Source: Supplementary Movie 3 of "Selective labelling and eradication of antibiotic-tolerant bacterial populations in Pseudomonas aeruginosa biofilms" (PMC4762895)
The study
The authors grow P. aeruginosa biofilms in flow chambers, treat them with colistin, a last-resort antibiotic, and use time-lapse confocal imaging, proteomics and mutants to study how the biofilm cells respond.

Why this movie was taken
It follows a wild-type PAO1 biofilm late in colistin treatment, in top view. The biofilm was grown for 72 h, then treated with 10 µg/ml colistin in the presence of 4 µg/ml propidium iodide (PI). Cells carry a GFP tag; PI stains dead cells. Live cells appear green; dead cells appear red or yellow. Single panel, confocal microscope, 40x objective, 8 frames. The caption gives 24 to 34 h of treatment (the methods say 24 to 32 h); no clock is printed and the frame interval is not stated. The related figure states that medium flows from the top of the image. Scale bar 10 µm.

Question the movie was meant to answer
Where are live and dead cells in the biofilm during continued colistin treatment, and does the amount, grouping or position of either change over time?

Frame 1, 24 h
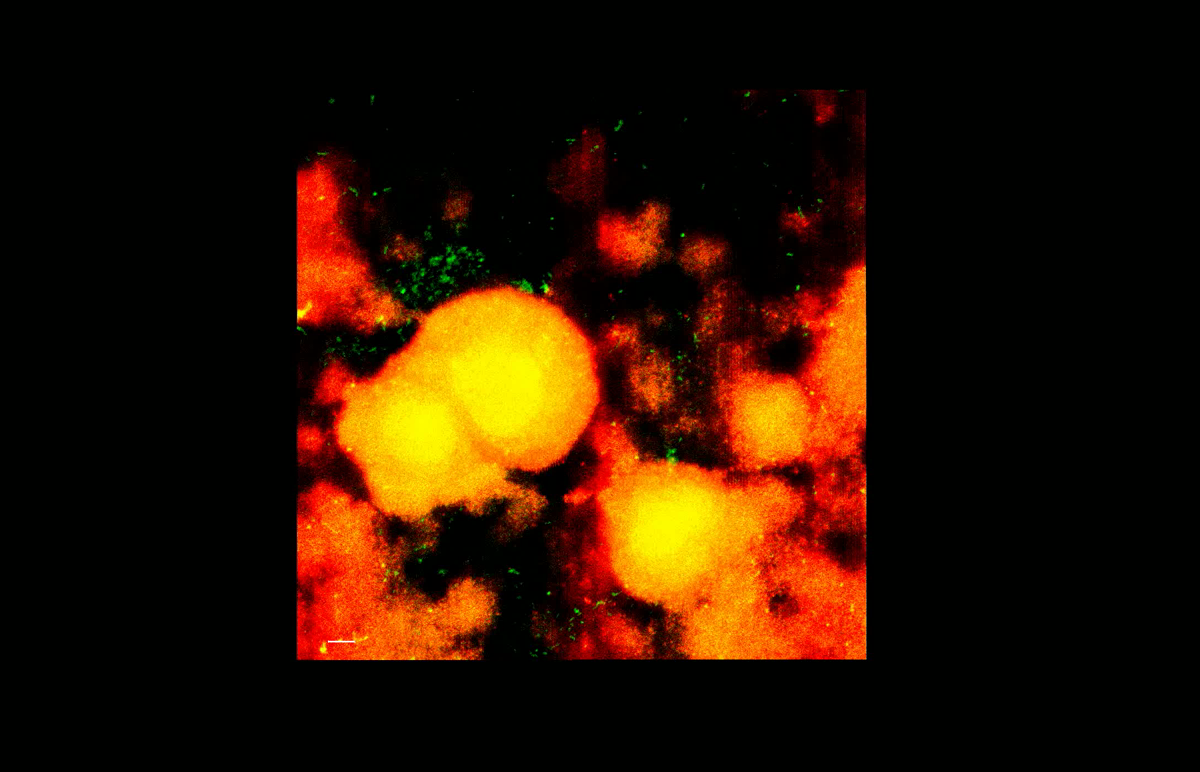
The system is a surface-attached community of P. aeruginosa, in which rod-shaped cells build dense microcolonies held together by secreted polysaccharides, proteins and extracellular DNA, while flowing medium supplies nutrients and, here, colistin. Colistin is known to bind lipid A in the outer membrane, displace the divalent cations that bridge it, and permeabilise both membranes. PI then enters and stains DNA, while cells with intact membranes exclude it and show GFP alone. The experiment asks whether survivors of prolonged exposure stay put, die, multiply or relocate.

After 24 h, colistin has killed most of the biomass. PI labels the microcolonies from rim to core, including the large rounded ones tens of micrometres across, so the matrix has not kept their cells alive, yet the dead structures remain standing. Many dead cells probably still retain GFP, giving the double signal; the rims carry relatively more PI, perhaps because outer cells have leaked more GFP. The saturated cores could hide a few live cells.

Cells with GFP alone are a small minority, scattered singly or in small clusters in the spaces between microcolonies. The largest loose group lies against the upstream side of the biggest dead microcolony. One frame cannot show whether these cells persisted there, grew there or arrived from elsewhere.

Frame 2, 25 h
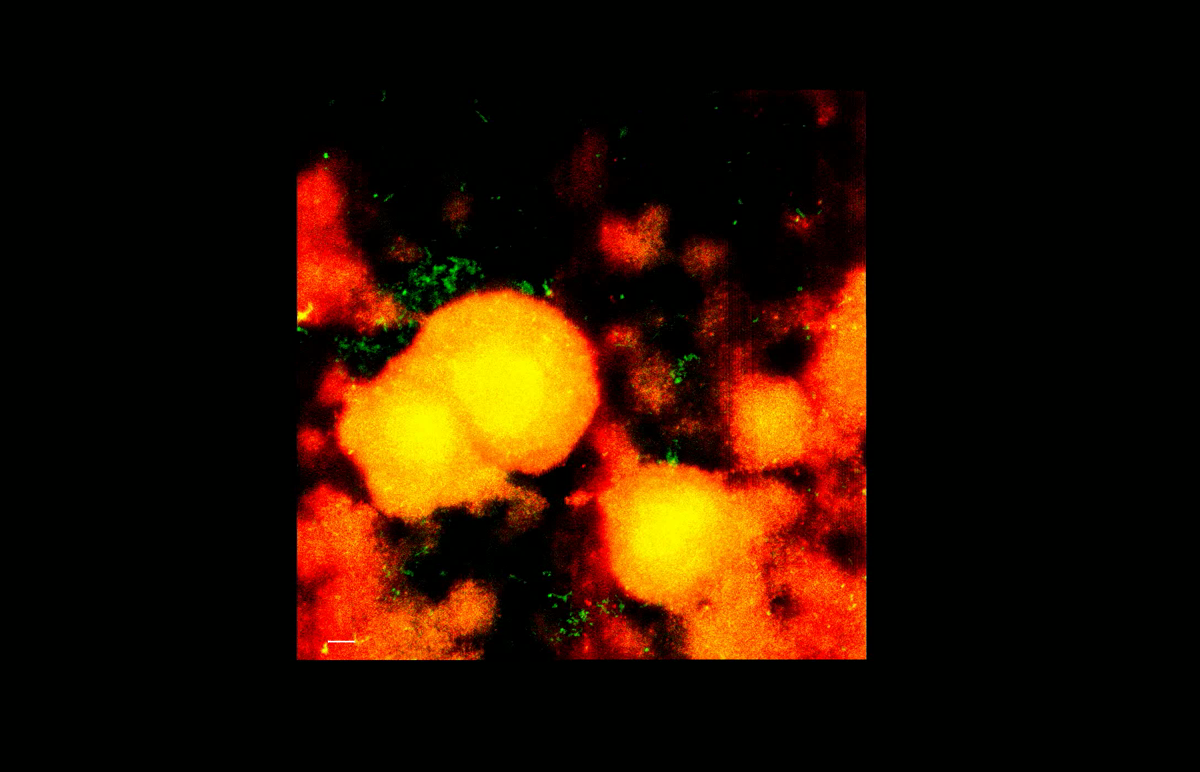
The surviving cells are mobile and starting to gather, while the large dead microcolonies around them stay fixed. Beside a small dead microcolony in the central gap, where a few dispersed cells lay at 24 h, PI-excluding cells now form a compact cluster, and their area has roughly tripled. The group on the upstream side of the largest dead microcolony has tightened into a denser mesh, and a loose group has gathered in the downstream channel, beside the second large microcolony. Single cells in the open upstream area occupy different positions, so at least some are moving, leaving or arriving.

A threefold gain within about an hour is faster than these cells would be expected to divide, so neighbours have probably moved in by twitching, in which type IV pili extend, attach and retract. Capture of cells carried by the flow could also contribute; frames this far apart cannot trace individuals. PI remains available, so the clustered cells have kept intact membranes despite continued colistin, which points to tolerance, although its mechanism is not visible here.

The small dead patches have already lost about a quarter to a third of their PI signal, and their residual GFP falls too, so thin dead biomass may be losing material; bleaching is the alternative.

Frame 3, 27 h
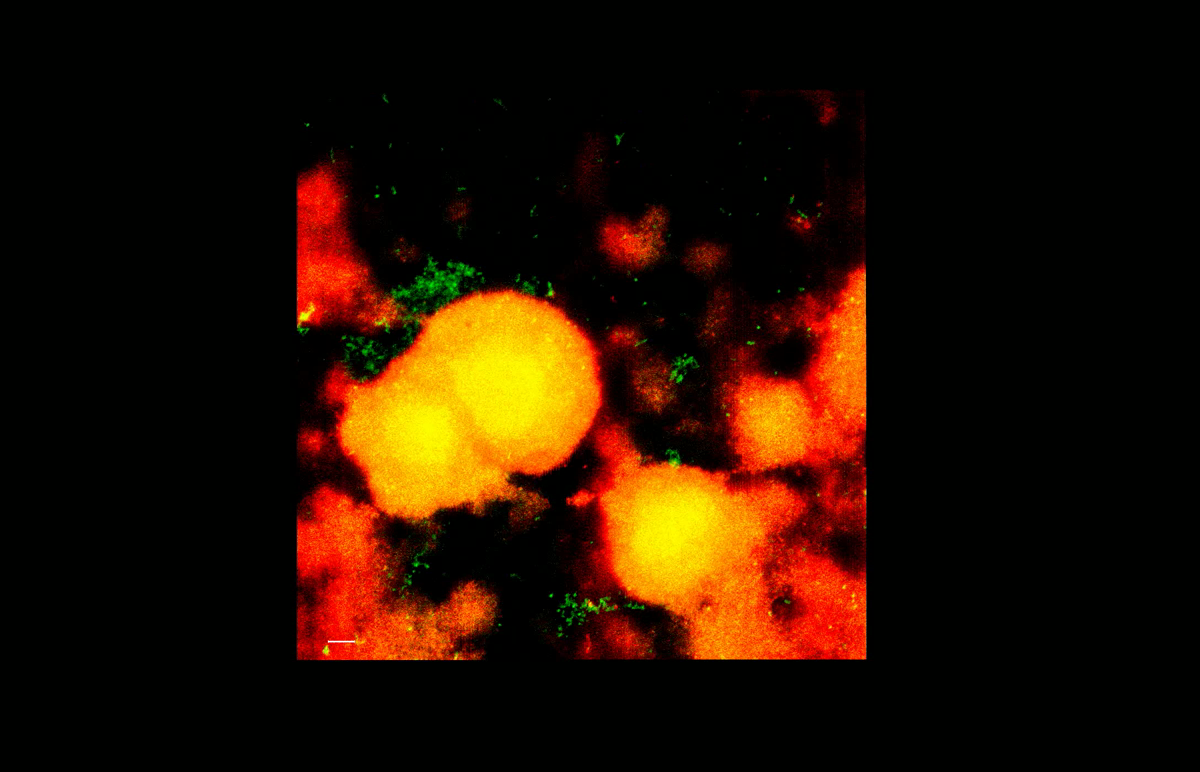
The surviving cells are mainly enlarging the groups they had already begun. The group upstream of the largest dead microcolony has filled in from an open mesh to a nearly continuous mass, with its live area up by about two fifths. Its neighbour in the adjacent crevice has spread instead: it covers nearly twice the ground but is still an open mesh. The downstream-channel group has also widened and reaches along the dead biomass, and the central cluster has gained cells without leaving its site. One new arrangement has appeared: a string of cells about 20 µm long just downstream of the largest microcolony, along the edge of dead biomass.

The groups largely exclude PI. A few PI-positive specks inside the downstream-channel group were there before it formed, so they are old dead cells or debris that the survivors have surrounded.

Groups that hold their place while gaining cells suggest retention by cell-cell or matrix contacts. Recruitment, division or both could supply them. In several bacteria type IV pili bind extracellular DNA (PMC13234629), so DNA from the dead cells could help hold survivors here, but this movie cannot test that.

The large dead microcolonies remain fixed. The small dead patches keep fading, now to between a third and a half of their 24 h PI signal, through loss of material, bleaching or both.

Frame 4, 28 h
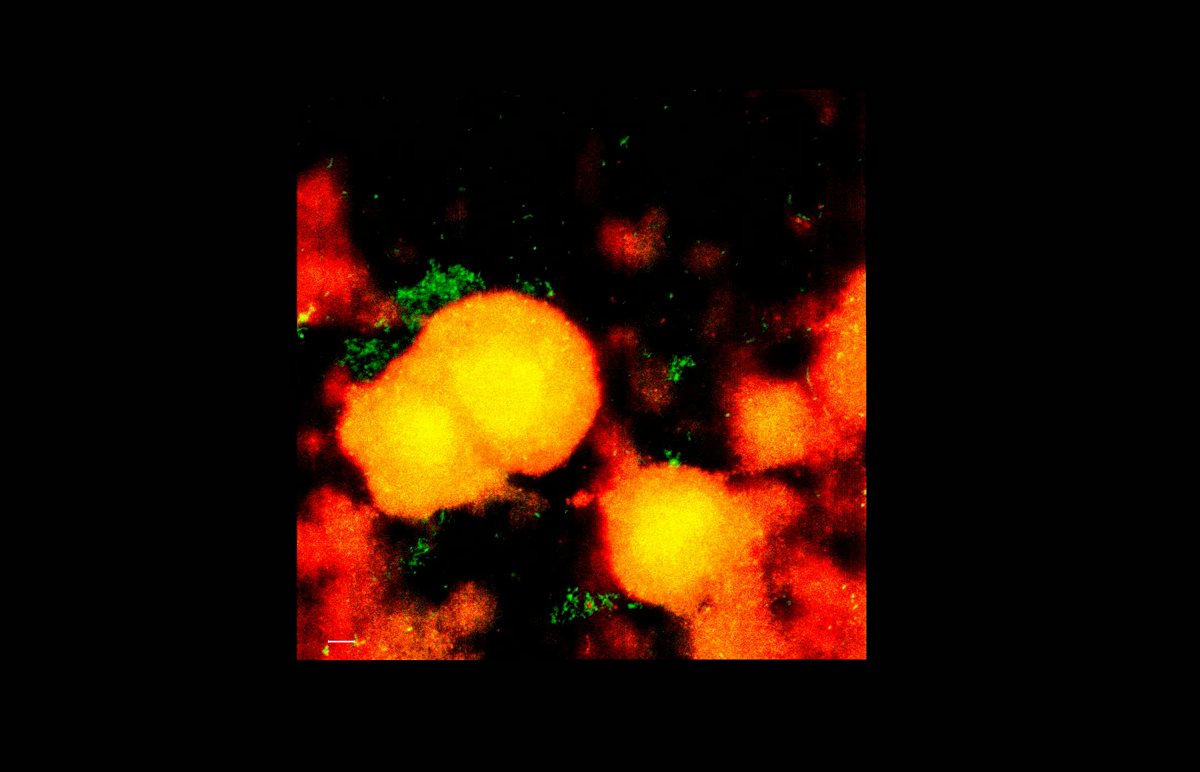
The survivors are adding cells at nearly every site they already occupy, some by filling gaps and some by spreading. The larger upstream group becomes denser within the same outline, so cells there are being added or drawn into its gaps. The crevice group instead covers about half as much ground again and remains a mesh, with its live area up by more than half. The downstream-channel group also covers more ground, though it gains less.

Just downstream of the largest microcolony, the loose string has shortened from about 20 to 13 µm and become thicker, its centre lying about 6 µm farther upstream, and a few cells sit separately at the microcolony's rim. Shortening into a clump and a shift against the flow fit cells pulling together, probably by twitching, better than division alone, although the clump also contains more cells than before. The central cluster has changed outline almost in place, so its cells are still rearranging.

Single cells in the open upstream area occupy new positions and are no more numerous than before. They could supply recruits, but the aggregates gain far more than these few cells could provide at one time.

The dense groups still largely exclude PI, consistent with continued tolerance. The large dead microcolonies have not moved, while the small dead patches fade further.

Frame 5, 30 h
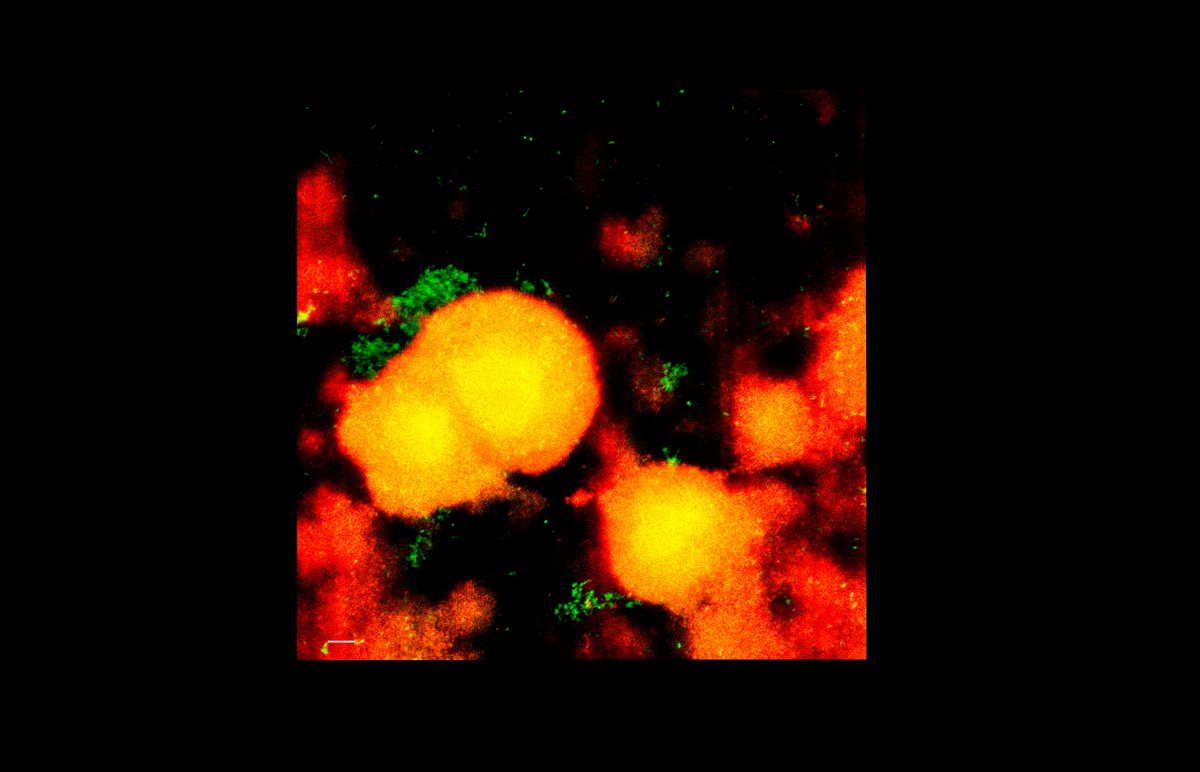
The survivors keep adding live material, but at the largest dead microcolony they do so mostly by filling in rather than spreading. The upstream group has drawn in its ragged outer edge by about 2 µm while its live area holds, and the crevice group closes gaps within a nearly unchanged footprint while gaining about a quarter in area. Growth alone should push an aggregate outward, so cells are probably pulling together, perhaps with pili, though flow pressing them against the microcolony or loss of outer cells could also contribute. Division inside remains possible.

Not every gathering is stable: a small clump in the open upstream area has gone, while single cells and a loose little group occupy new sites there. The central cluster has been reshaped and its bulk lies about 4 µm away, mostly downstream, against the edge of the fading dead patch. Just downstream of the largest microcolony, the clump keeps its place and is only slightly longer, about 16 µm, while the small group at the microcolony's rim is growing, so cells now gather at both ends of the gap between them.

The dense groups still largely exclude PI, and no large dead microcolony disperses. A few GFP-bright rods lie over the dead masses; seen from above, they could be live cells on top or dead cells that kept GFP.

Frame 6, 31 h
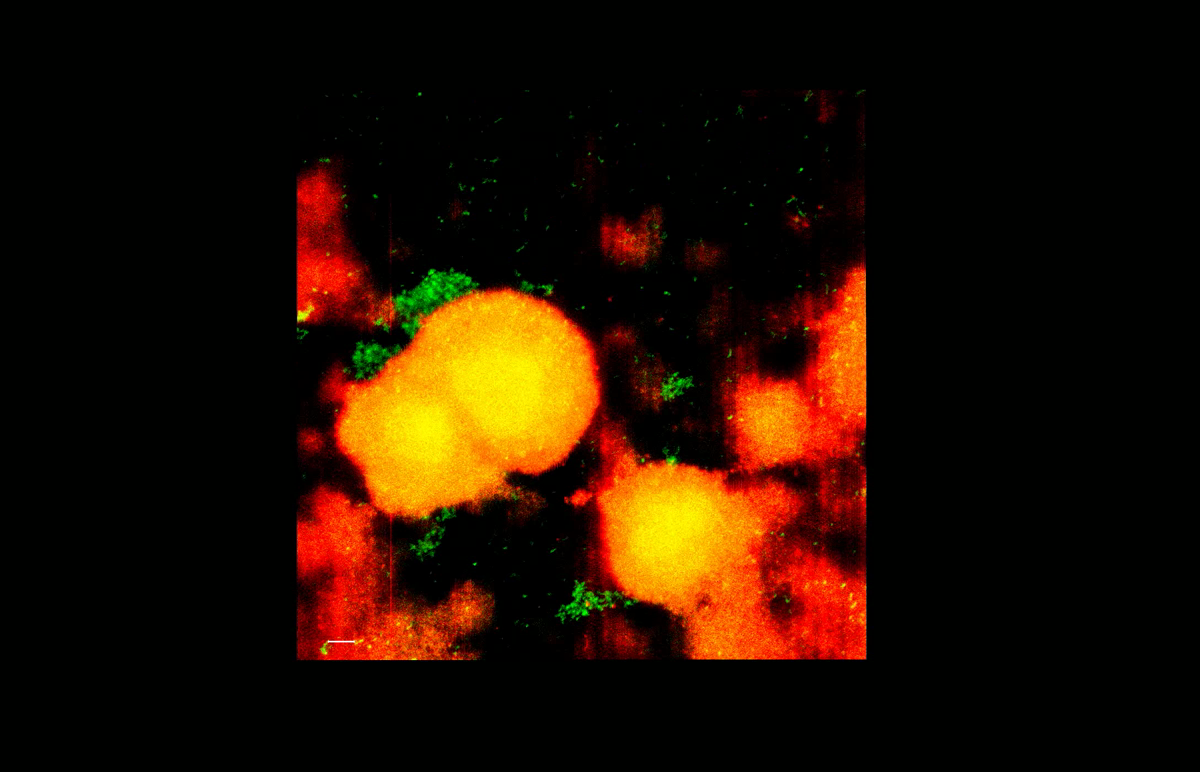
The surviving population is not simply draining into its aggregates: more PI-excluding single cells now lie in the open upstream area, about half as many again as in the previous frame, while the aggregates keep filling in. If recruitment only drew on a fixed pool, single cells should become scarcer. New cells are therefore probably supplied by division, arrival from farther upstream or release from other clusters. The loose little group seen there at 30 h has broken up or moved on.

Against the largest dead microcolony, the upstream group has closed most of its remaining gaps within much the same outline, and the crevice group has pulled in its outer edge, continuing the compaction. The downstream-channel group makes the clearest gain, from a gappy mesh to a largely continuous mass on the same ground.

Just downstream of the largest microcolony, the clump has shifted about 4 µm, partly upstream, and has nearly joined the growing group at the rim, so a broken band of cells now reaches the dead biomass. Moving against the flow argues for motility or for gain at one end and loss at the other, rather than drift. The central cluster has moved about 4 µm downstream and changed shape, consistent with motile cells, flow or both. The large dead microcolonies remain in place.

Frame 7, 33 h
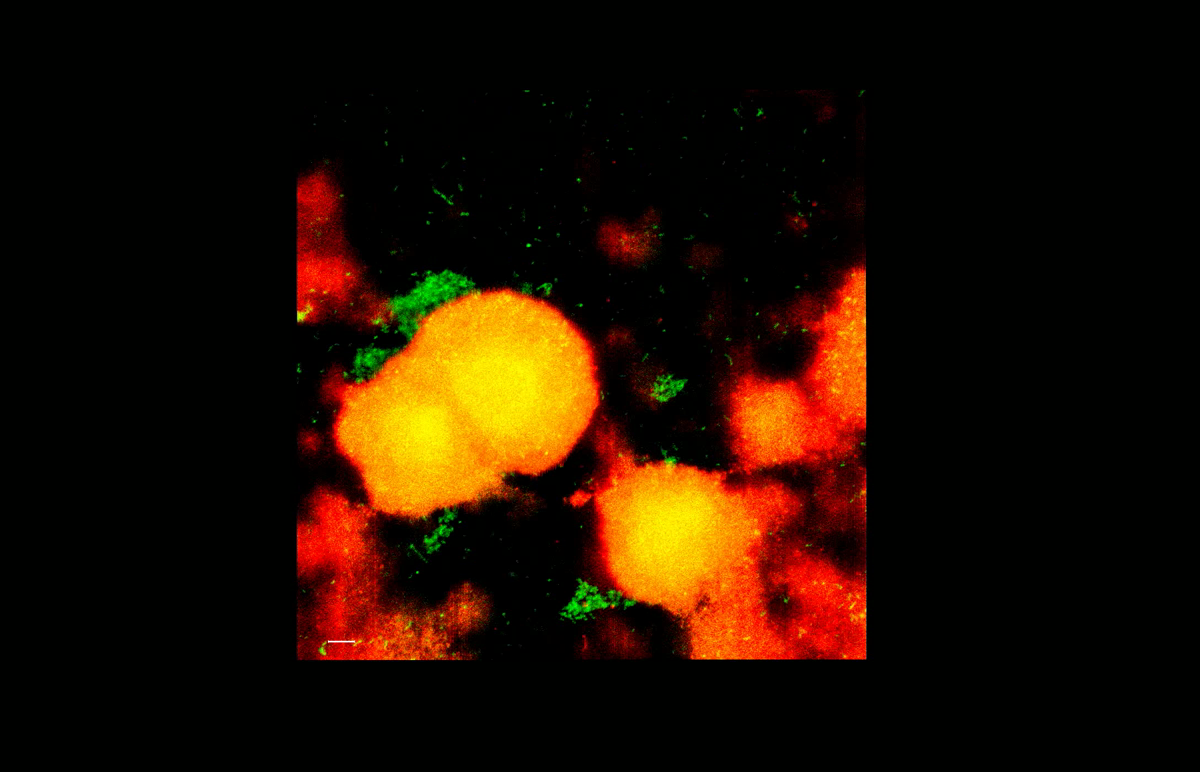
The survivors are still thickening the aggregates they built. Just downstream of the largest dead microcolony, the clump has condensed into a denser strand leading toward the rim, leaving a thin line of cells about 8 µm long beside it. A similar line, about 11 µm long, lies in the open upstream area and resolves into three rods end to end. That fits cells aligned as in twitching groups, or daughters that have not separated, better than one elongated cell with blocked division; the fainter line beside the strand is less clear.

The central cluster has compacted and shifted about 3 µm sideways toward the largest microcolony. Because this is across the flow, flow alone is unlikely to explain it, and coordinated motility or uneven gain and loss of cells fits better. The downstream-channel group has gained further and covers slightly more ground.

Single cells upstream remain clearly more abundant than during the first hours of the movie, close to the 31 h level, so that increase was not a brief fluctuation and supports a continuing supply of cells. More GFP-bright rods also show over the dead mass at the downstream edge, some grouped. These may be survivors settling on dead biomass, but the PI signal beneath them hides whether they exclude PI. The aggregates still largely exclude it, so tolerance persists.

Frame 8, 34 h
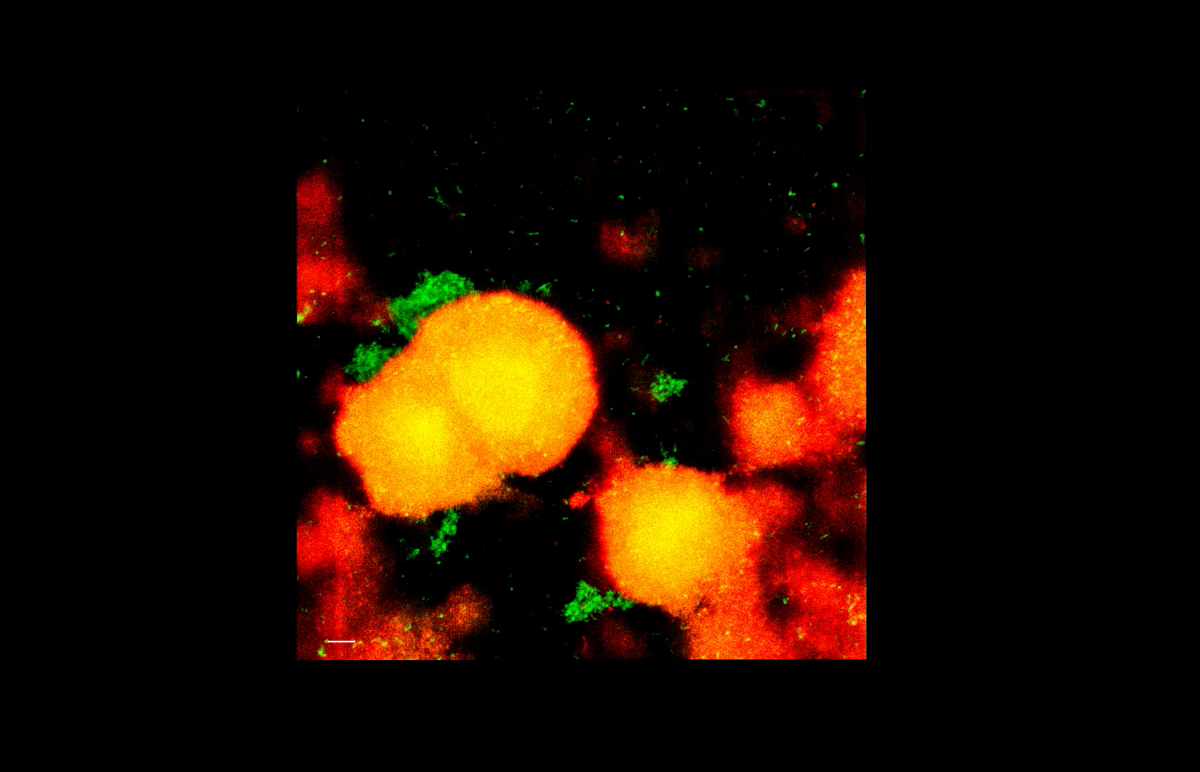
The survivors keep remodelling and enlarging their aggregates under colistin. The line beside the downstream strand at 33 h has become a short clump, and the chain in the open upstream area has rearranged into a small angled group; a single filament would be unlikely to do either within about an hour, so both were probably made of separate cells.

The downstream strand is thicker and now nearly continuous up to the dead microcolony, probably through twitching and cell-cell contact, with division possible. The central cluster is denser and has stayed put since 33 h, but it now lies about 9 µm from where it was at 27 h, downstream and toward the largest microcolony, over the site of the small dead patch that has almost faded away. The crevice group has spread outward about 2 µm and gained about a quarter in live area, so compaction is not uniform, and growth or recruitment could explain this.

Single cells still change places upstream and are about twice as numerous as at 24 h. After ten hours the aggregates largely exclude PI and cover about four times the live area they began with, while the large dead microcolonies remain fixed. Tolerant cells have gathered and increased beside the dead biomass; the small groups of GFP-bright rods over the dead masses may be the start of settlement on it.

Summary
In this system, P. aeruginosa builds matrix-held microcolonies, which colistin attacks by binding lipid A and permeabilising the membranes. By 24 h of treatment most biomass was PI-positive, with PI-excluding survivors scattered between the microcolonies or loosely grouped beside them. The survivors began clustering by 25 h, and by 27 h the main aggregates were recognisable. From 28 to 34 h these became denser, while single cells kept changing position and, from about 31 h, were roughly twice as common in the open upstream area. The large dead microcolonies stayed in place; small dead patches faded almost completely.

The aggregates behaved differently. The group upstream of the largest microcolony filled in and slightly contracted, whereas the crevice, central and downstream groups gained both cells and ground. The central cluster moved about 9 µm between 27 and 34 h, downstream and sideways, over the fading dead patch. The early threefold gains within about an hour suggest recruitment, probably by twitching, with cell-cell or matrix adhesion holding the cells; division and flow-borne arrival may add more. Continued PI exclusion shows intact membranes, consistent with tolerance, but does not reveal its mechanism.

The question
The movie answers clearly on position, grouping and live amount. Dead cells form the fixed microcolonies throughout. Live cells lie in the gaps and against the flanks of that biomass, and change from loose scatter at 24 h to discrete aggregates at 27 h and compact ones at 34 h. The PI-excluding area of the five main aggregates rises about fourfold, from roughly 230 to 990 µm². This is area seen from above, not a cell count, and brighter or thicker groups could exaggerate it.

GFP-bright rods over the dead masses also become more frequent, and small groups form on the dead mass at the downstream edge. They may be survivors settling on dead biomass, but the PI signal beneath them hides whether they exclude PI. Neither the source of the added cells nor the motility mechanism is resolved.

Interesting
The strand just downstream of the largest microcolony ends, at 34 h, about 12 µm farther upstream than the string seen at 27 h, and touches dead biomass. Flow alone is therefore a poor explanation; attraction, or gain at one end and loss at the other, is possible. I am confident of the displacement and unsure of its cause. Minute-scale tracking, flow reversal and pilA or chemotaxis mutants would test it.

Small dead patches, especially in the central gap, fall to about a tenth or less of their 24 h PI signal, while large microcolonies persist. This could mean erosion or DNA degradation. Several isolated PI-positive specks keep much of their brightness meanwhile, so uniform bleaching is unlikely to be the whole cause, but saturation may hide similar loss in the large ones. Unilluminated controls and a matrix stain would help.

Small live groups on the upstream faces of two large microcolonies stay at about 15 to 20 µm² from 24 to 34 h while nearby aggregates grow severalfold. Division at one rate everywhere would not give this unless daughters leave, so local recruitment, shear or adhesion probably differs. I am confident of the difference, less of the cause. Varying flow, tracking cells and using a division reporter would separate retention from growth.

